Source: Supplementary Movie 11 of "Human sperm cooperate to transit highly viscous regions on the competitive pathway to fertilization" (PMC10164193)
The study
The authors place raw human semen (low viscosity, typically below 10 cP) in contact with more viscous media in a microfluidic setup, imitating viscosity contrasts in the female reproductive tract. They film how sperm swim and whether they interact physically. They call sperm that are attached to each other and travel together a "sperm group".

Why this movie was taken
It follows a sperm group migrating between 65 cP polyvinylpyrrolidone (PVP) medium and the original seminal fluid. Live, apparently unlabelled human sperm are seen in transmitted light (grayscale), in a single panel; there is no fluorescent marker. The paper's assays used an EVOS microscope with a 20x objective. Whether this sample is donor (frozen-thawed) or patient (fresh) is not stated. The field and apparent magnification differ between the first and last frames. No clock, scale bar or labels are visible in those frames; frame interval and playback speed are not given, and many frames are repeats.

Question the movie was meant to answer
How do sperm in a group move, and does their association change or stay the same, when they pass between the viscous medium and seminal fluid?

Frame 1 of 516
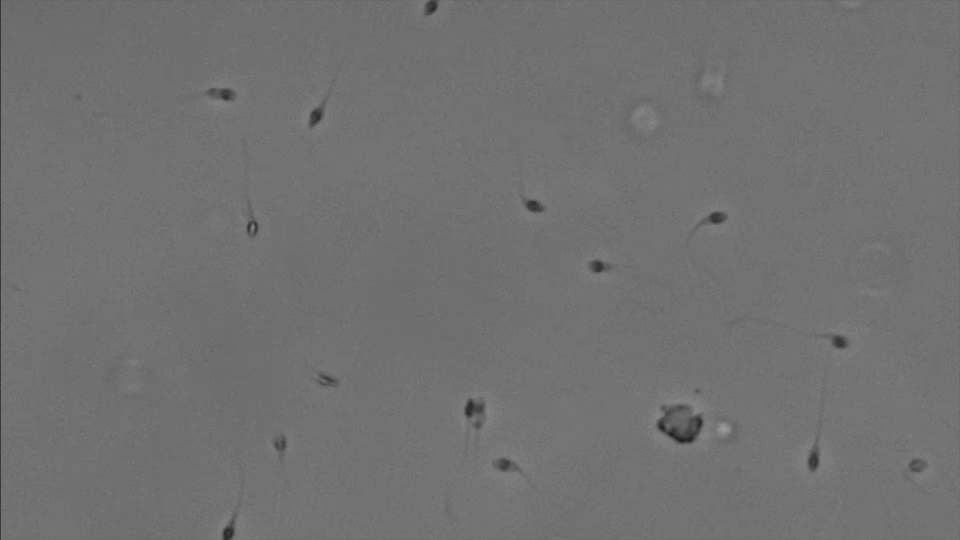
Human sperm are single cells built for swimming: a compact DNA-packed head capped by the acrosome, a mitochondria-rich midpiece, and a flagellum whose dynein motors slide microtubule doublets to send bending waves toward the tip. At this scale inertia is negligible, so speed and path depend on beat shape and fluid resistance. In other work, viscous media lower the beat's amplitude near the head, confine bending more to the distal tail and reduce head yaw and rolling. The experiment asks whether sperm that travel attached stay together when that resistance changes between 65 cP PVP and thin seminal fluid.

Most sperm here are solitary, well spaced and pointing in many directions, so no common heading is evident. One pair, below the middle of the field, is the clear candidate group: two heads lie side by side with their tails trailing roughly parallel, an arrangement that would let both push the same way. The heads could be adhering, or merely overlapping at different depths; shared travel would have to separate these. The larger granular round cell is probably a leukocyte or immature germ cell, both common in raw semen. A single frame cannot show who is swimming, and no fluid boundary is visible, so the medium around the pair remains uncertain.

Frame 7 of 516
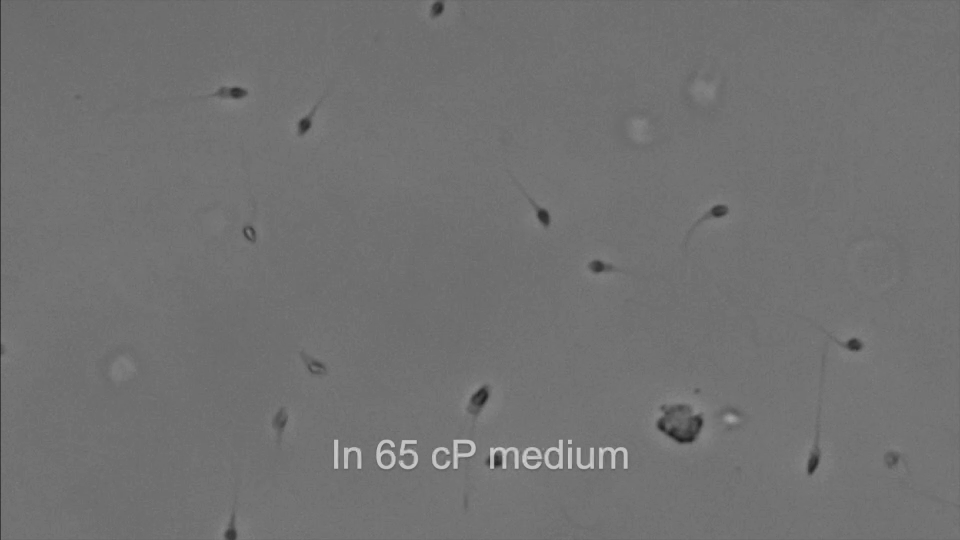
The paired sperm are swimming as one unit through the viscous PVP, which the caption now gives as 65 cP, settling the earlier doubt about their medium. The two heads advance together by less than a head length, tails trailing, while the round cell and one nearby sperm stay put, so the flagella rather than bulk flow are driving them. The heads also shift from side by side to nearly superimposed, and the darker one appears first on one side and then on the other. This suggests the pair rolls about a shared long axis, showing each flattened head in turn face-on and edge-on. Staying together through that turn favours attachment over chance overlap, though the interval is short.

Several solitary sperm also creep head-first, on different headings and by similar distances, and one swings its head from side to side. The pair therefore shows no clear speed advantage yet, and no fluid boundary has been reached.

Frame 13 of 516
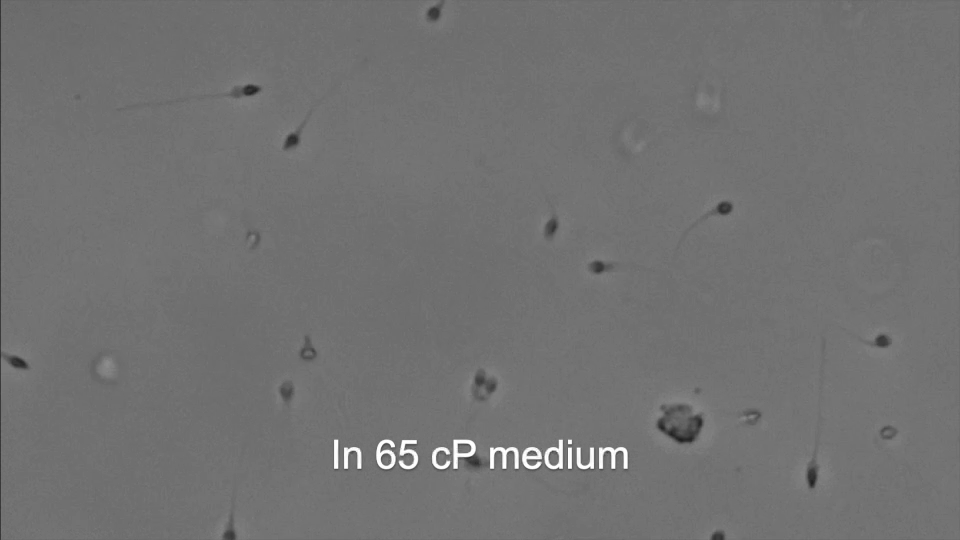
The sperm group keeps swimming as one unit and rolls as it goes. Its joined heads advance about half a head length, stacked nearly in line at first, then open to show several lobes: two darker ones in front and paler ones behind. The paler lobes could be the hind parts of two heads or midpieces, but they could also be further heads, so my earlier count of two may be too low. The cluster stays compact as it turns, which strengthens the case for head-to-head attachment, probably by surface adhesion, though the bond itself cannot be seen.

The group gains no speed from this: a solitary sperm to the right of the round cell covers roughly twice the distance, while others match the group or barely move. Another lone sperm passes close behind the group's heads, near its tails, without visibly joining, so proximity alone may not be enough for attachment. The round cell stays put, again arguing against drift.

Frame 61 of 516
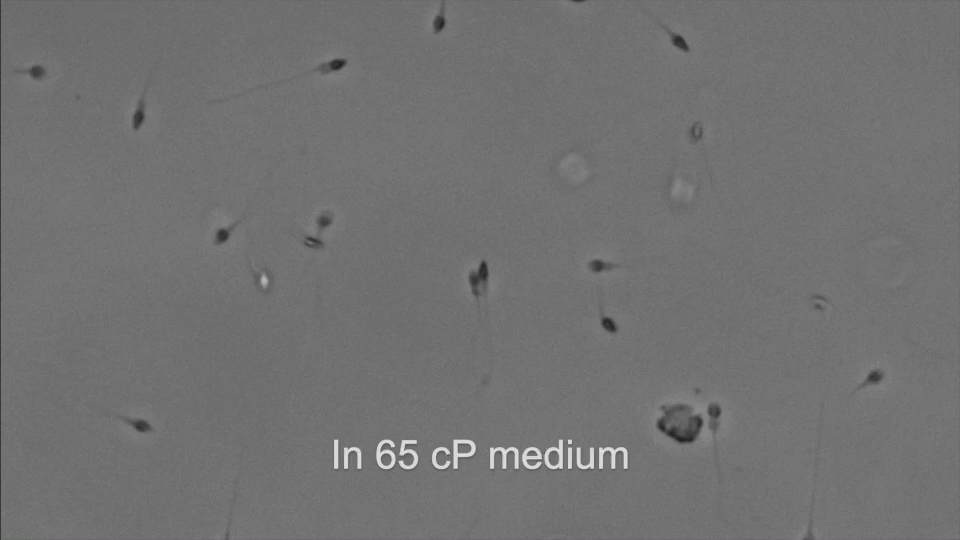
The sperm group holds together through a sustained run in 65 cP PVP, advancing about five to six head lengths along a nearly straight path. The heads alternately open side by side and stack. The leading head lies on one side early and on the other by the end, as expected if the joined cells roll while keeping fixed positions. Two trailing flagella are now distinguishable, so two sperm is the simplest count, and the extra pale lobes were probably hind heads, midpieces or retained cytoplasm at the necks.

Attachment still brings no clear speed gain, since several solitary sperm cover similar distances. Contact alone does not ensure binding: one swimmer brushes a nearly stationary sperm and moves on, and the one behind the group leaves. To the group's left, a swimmer catches up with a sperm whose head points backward or crosswise, and the two advance pressed together for a while. The odd sperm was already moving neck first before it was touched, with a faint flagellum trailing behind its head. It is therefore probably a self-propelled cell with a sharply bent neck or midpiece, and pushing is not needed to explain its progress. No fluid boundary has been crossed.

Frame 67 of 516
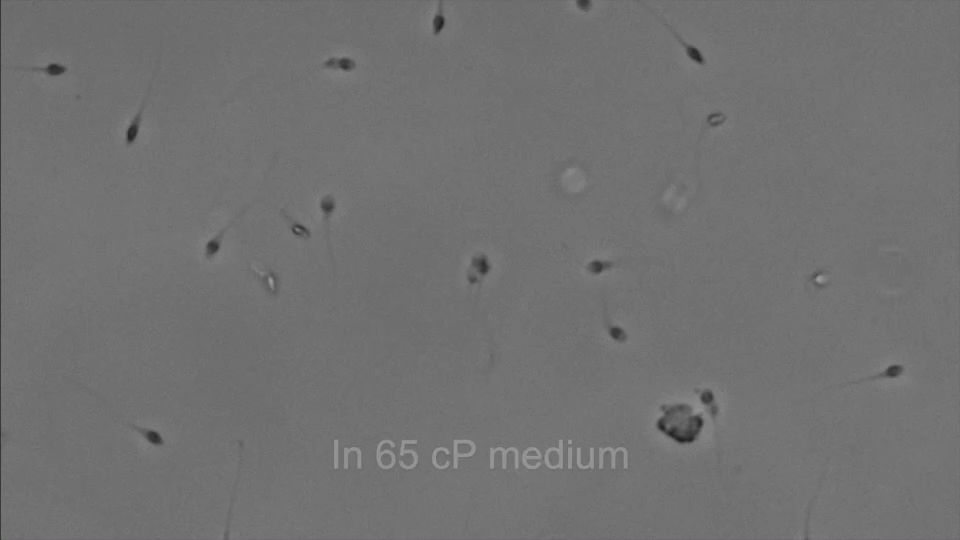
The sperm group stays attached through another turn of its roll, still in PVP. Its heads go from side by side to superimposed, then open again into several lobes, and the tails keep trailing behind. Such regular return to a compact cluster fits cells rotating together around a fixed contact, driven by three-dimensional flagellar beating, although the rotation direction cannot be read here. The group advances only about half a head length, while several solitary sperm cover roughly a full one, so over this short interval attachment brings no speed benefit and may even cost some.

The possible new adhesion to the group's left now looks unlikely: the forward swimmer pulls ahead with its own tail trailing, while its crosswise neighbour drops aside, its head swinging around. That favours pushing or a brief snag, with the passing flagellum perhaps nudging the neighbour away. Another sperm slides along the round cell and keeps advancing. No fluid boundary is visible yet.

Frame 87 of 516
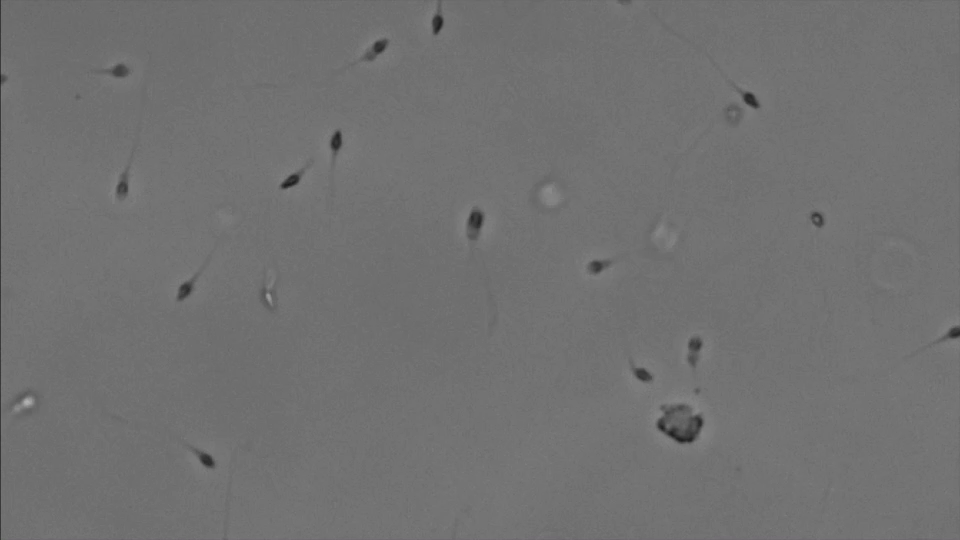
The sperm group stays joined through at least one more roll while advancing about two head lengths through the viscous PVP. Its heads open side by side, stack, reopen with two flagella trailing in parallel, then close again. That repeat supports two cells turning as one body around a stable contact. Many free swimmers cover two to three head lengths, so the pair still gains no speed, perhaps because the extra head drag or imperfectly matched beats offset the second flagellum's thrust.

To the group's left, the crosswise sperm advances one to two head lengths with its neck in front and its head pointing largely backward. It is no longer touching the forward swimmer, and the gap between them widens. A sperm with a bent neck or midpiece would move this way, because its flagellum folds back past the head and still pushes in the direction of the bend. Towing through an unseen tail contact is possible but unnecessary. The sperm beside the round cell pulls clear, showing only transient contact there.

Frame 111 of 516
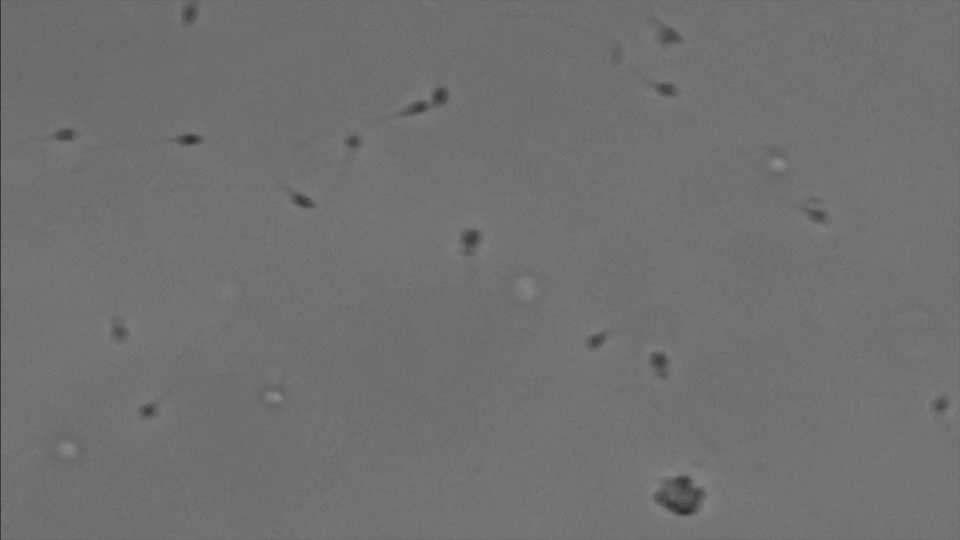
The sperm group stays attached through another cycle, its heads opening side by side and closing again while it gains about two head lengths on the round cell. Since free swimmers cover similar or slightly greater distances, the bond withstands rolling in viscous fluid without adding speed. At the end, every cell, even the inert ones, shifts by the same amount, which fits recentring of the view better than flow. No fluid boundary appears.

Solitary sperm keep colliding. One reaches the round cell and its head comes to overlie it; this could be adhesion or passage above or below, and does not show phagocytosis. Two other pairs of swimmers meet head to head, too recently to tell attachment from overlap.

The crosswise sperm now shows its own propulsion. A short thick stub, probably the midpiece, points forward from its head, while a thin flagellum trails behind, so the tail must bend back near the neck. It advances about two head lengths as the forward swimmer draws further away, which fits a bent sperm swimming alone.

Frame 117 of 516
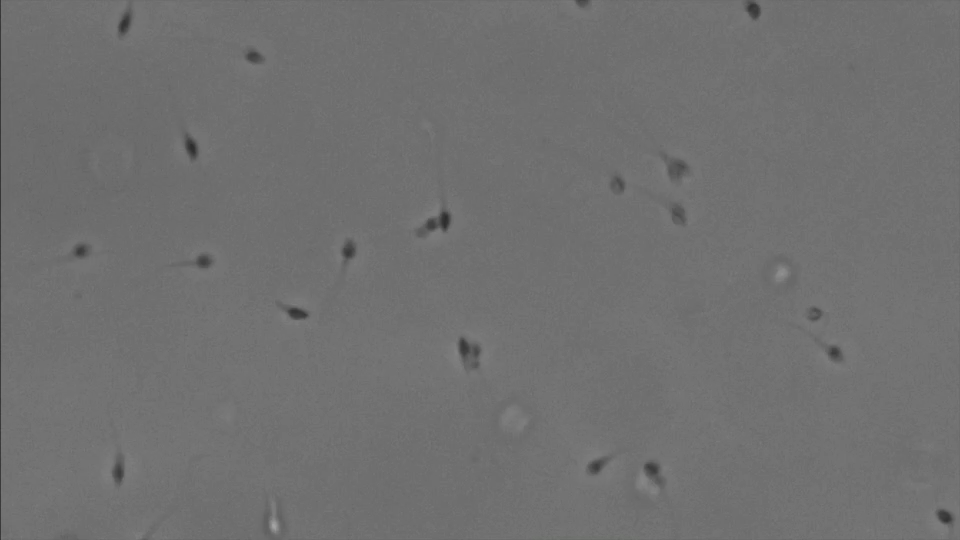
The sperm group stays attached as its members roll again in the viscous PVP. The heads, nearly superimposed at the start, open into one dark head beside a paler, lobed neighbour. Against nearby slow cells, the group gains only about half a head length. The whole field, inert cells included, shifts the same way because the view is re-centred, so this is not flow, and no fluid boundary has appeared.

The two recent collisions now differ. To the group's right, the overlapping heads separate and one sperm swims past, so they only crossed. Ahead of the group, two heads remain pressed together while one cell turns crosswise, its long flagellum now visible and angled away from its partner's. They barely advance, probably because misaligned thrusts do not add. That is persistent contact, not yet shared travel. The bent sperm to the group's left keeps nearly the same gap to the forward swimmer over this short interval, without visible contact, so nothing here requires a link between them.

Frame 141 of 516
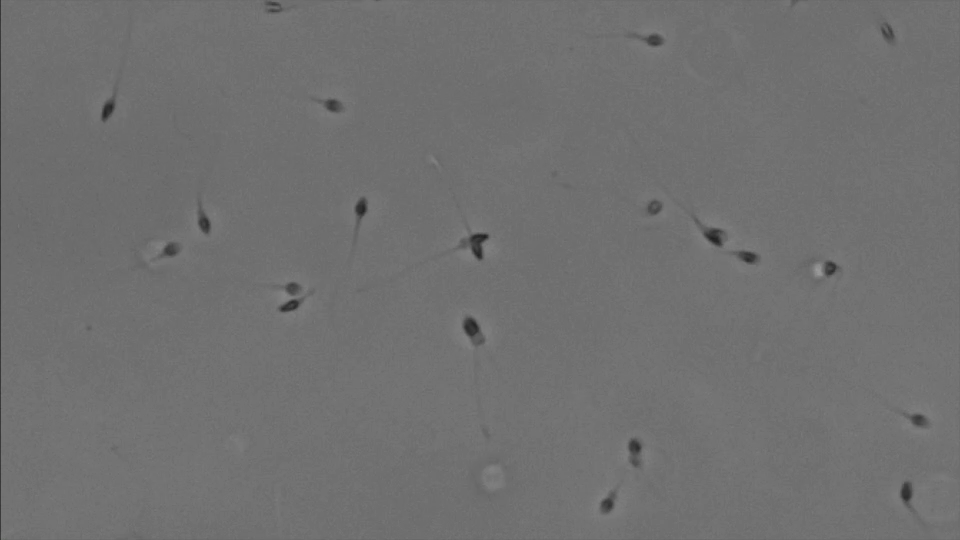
The sperm group completes at least one more roll while advancing about two head lengths through the viscous medium. Its paired heads show side by side, then one dark head masks most of the other, with one long flagellum clearly visible behind. Several lone swimmers cover nearly three head lengths, so attachment still brings no speed gain, and no fluid boundary is visible.

The crossed pair ahead shows why alignment matters. The heads stay pressed into a V with flagella nearly at right angles, and both shift only about one head length. One sperm appears to push its partner's head sideways, pivoting it about a nearly stationary tail tip, so much thrust probably goes into turning.

To the group's left, the bent sperm swivels until its head points backward and keeps advancing at about half the speed of the forward swimmer, which leaves it well behind. A slow, self-propelled cell explains this better than any link between them. Another swimmer, arriving from further left, now reaches the bent sperm's side, too recently to judge adhesion.

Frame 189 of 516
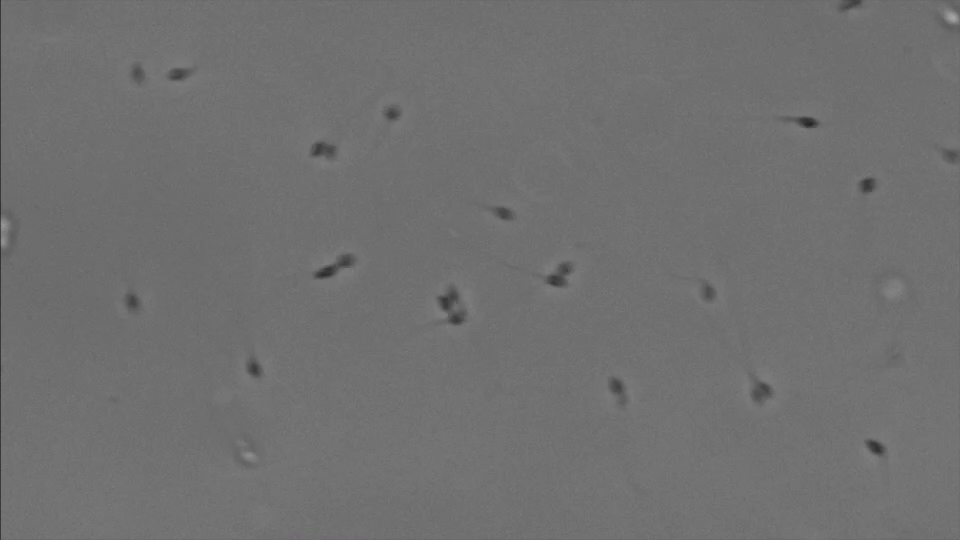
The third sperm reaching the group makes head contact without yet joining it. It is the swimmer that had just come alongside the bent sperm: it stays beside that cell briefly, then leaves it and outruns the group, about six head lengths against five. Its head ends against the pair's two joined heads, its tail still pointing sideways. The heads shift across one another as they meet, so crossing is at least as likely as recruitment. The original pair stays attached, rolling through several open and stacked views.

The bent sperm, left alone, still gains about two head lengths neck first with no neighbour touching it, which is good evidence that its own flagellum drives it. A further swimmer then catches it, and the two end with their bodies in line, one head at each end.

The crossed pair ahead has become a travelling pair. One cell swings round until the angle between the tails roughly halves, and the joined heads then advance about two to three head lengths between their two headings, as added thrusts would predict. To its right, another two-lobed unit also advances. The shared final shift of the field is recentring, and no fluid boundary is visible.

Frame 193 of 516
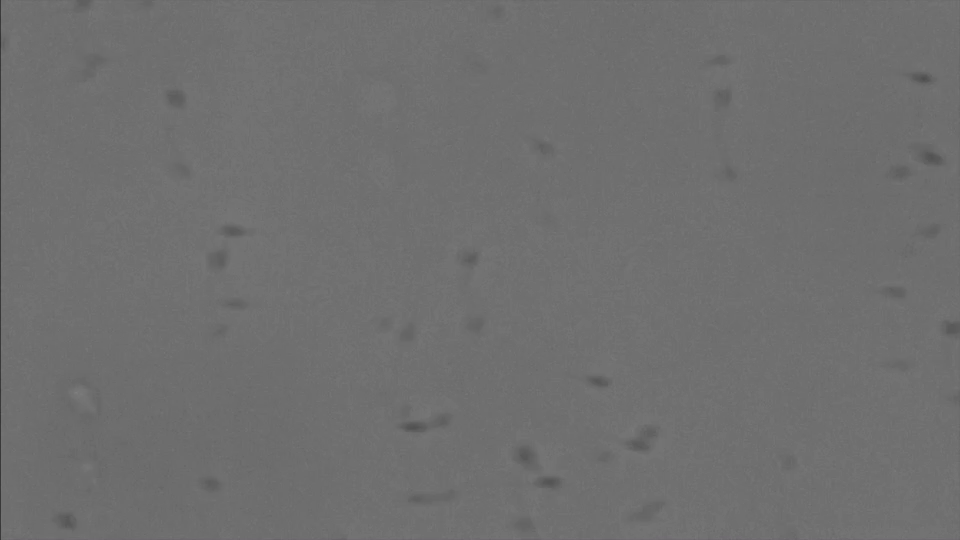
The original pair stays attached and keeps rolling in the viscous medium, its heads opening into a narrow one beside a paler one, then stacking into a single blurred mass. The third sperm now looks like a passer-by: its head slides steadily across the pair's heads along its own heading, and the offset between them grows by roughly half a head length. Its own sideways thrust probably carries it past, perhaps with brief or no adhesion.

The two-headed units on either side of the group hold their spacing better. The one to the left pairs the bent sperm with its latest companion, their heads at opposite ends of a narrow junction, and the one to the right keeps its heads pressed together. Both fit continued contact, though the interval is short.

The large shared displacement comes from moving the view, and blending duplicates many cells in the last frame, so neither flow nor a denser population is shown. No fluid boundary is visible.

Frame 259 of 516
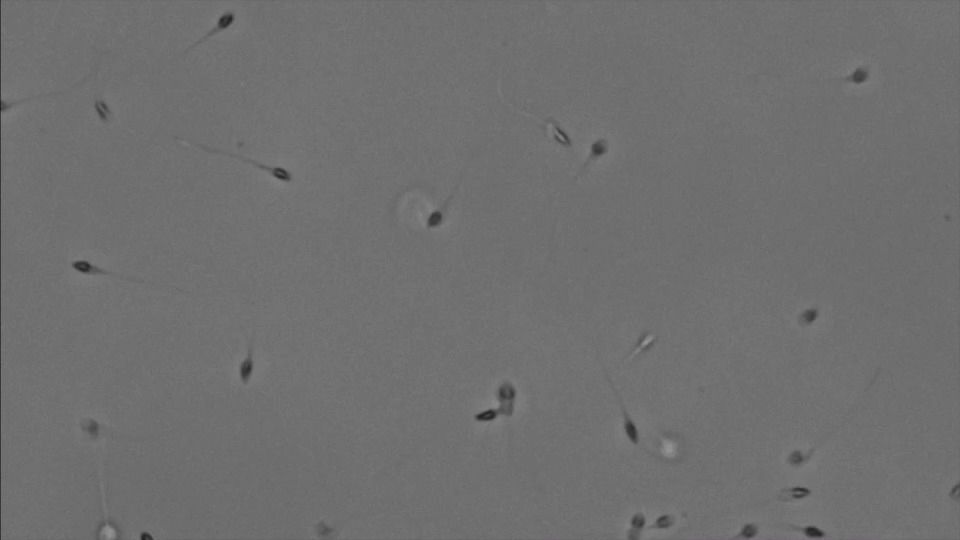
The original sperm group survives another collision and gains a companion. The pair can be followed while the view moves, rolling with heads alternately stacked and side by side. The two-celled unit to its left runs into it: the forward swimmer of that unit crosses over the pair's heads and leaves on its own heading, while the bent sperm it had accompanied stays behind, beside the pair.

The bent sperm then travels parallel to the group with its head pointing backward and a thin flagellum trailing, first about a head length to one side. Later its kinked midpiece reaches the pair, and it swings crosswise with that midpiece against the pair's hind end. Its own flagellum can explain the shared progress, since it has swum this way alone. Adhesion may add to it, but towing is not shown.

Several free swimmers cover up to about eight head lengths while the group covers five to six, so joining still brings no speed gain. The travelling unit to the group's right comes apart as one cell draws ahead and the other lags, so aligned contact need not last. The medium cannot be read from the image, and no boundary is visible.

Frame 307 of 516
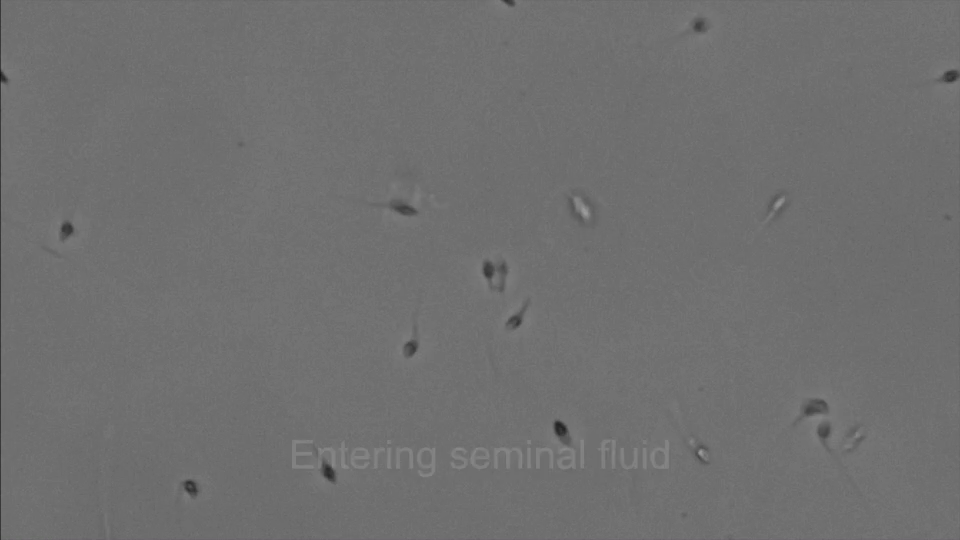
The sperm group keeps its two members joined while the bent sperm slips from beside their hind ends to a place behind them. The gap to the pair is not fixed: it opens to about two head lengths, then narrows again. The bent sperm's midpiece stub points forward, its head backward, and a thin flagellum trails behind in several views. A self-propelled follower explains this better than a taut tether, although occasional adhesion at the bend remains possible.

The pair rolls through open and stacked views while advancing five to six head lengths. In open views the heads splay apart and converge on a pale, box-like body at their bases, so I correct my earlier head-to-head reading: the bond probably lies near the necks or midpieces. The pale body could be a looped midpiece or retained cytoplasm, which in human sperm sits at the neck (PMC3551780). Nearby free swimmers cover similar distances, so the group pays no clear speed cost.

The caption now announces entry into seminal fluid. Thinner fluid should reduce drag and the viscous load on the beat, but no boundary, speed-up or detachment of the pair is visible yet.

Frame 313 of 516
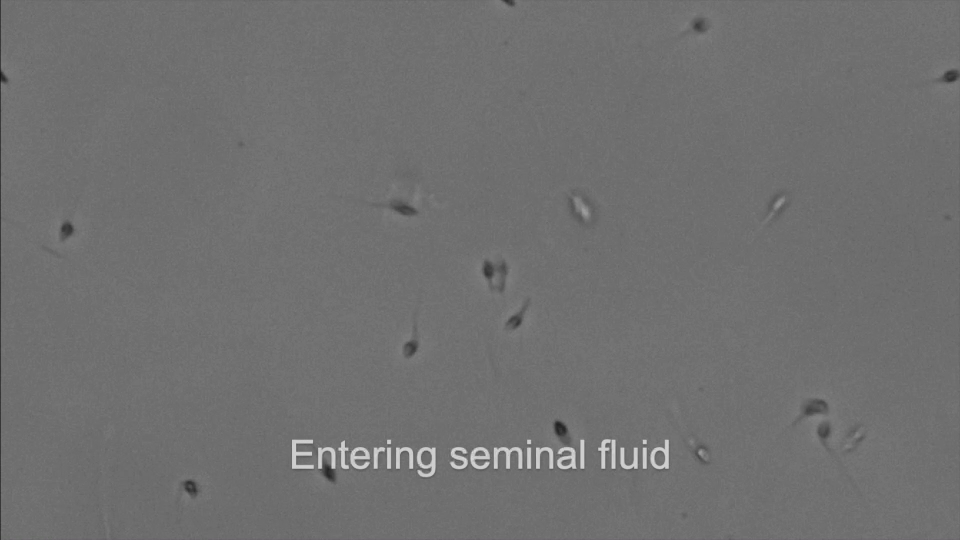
The sperm made no visible progress in this interval, because the movie is held on a single image while the caption appears. Every head keeps its place and even the free swimmers' flagella hold the same shape, so this is an editing pause. It should not be read as sperm stopping, or the group stalling, on meeting seminal fluid.

The held view does bear on how the group is joined. The two heads stand apart while their hind parts run back side by side and meet, which again favours a bond near the necks or midpieces. The bent sperm lies just behind with its head pointing away, and its midpiece stub angles past the pair instead of into it. No attachment point is visible at this moment, as expected if it is following under its own power. Whether the group stays together or speeds up in the thinner fluid remains untested.

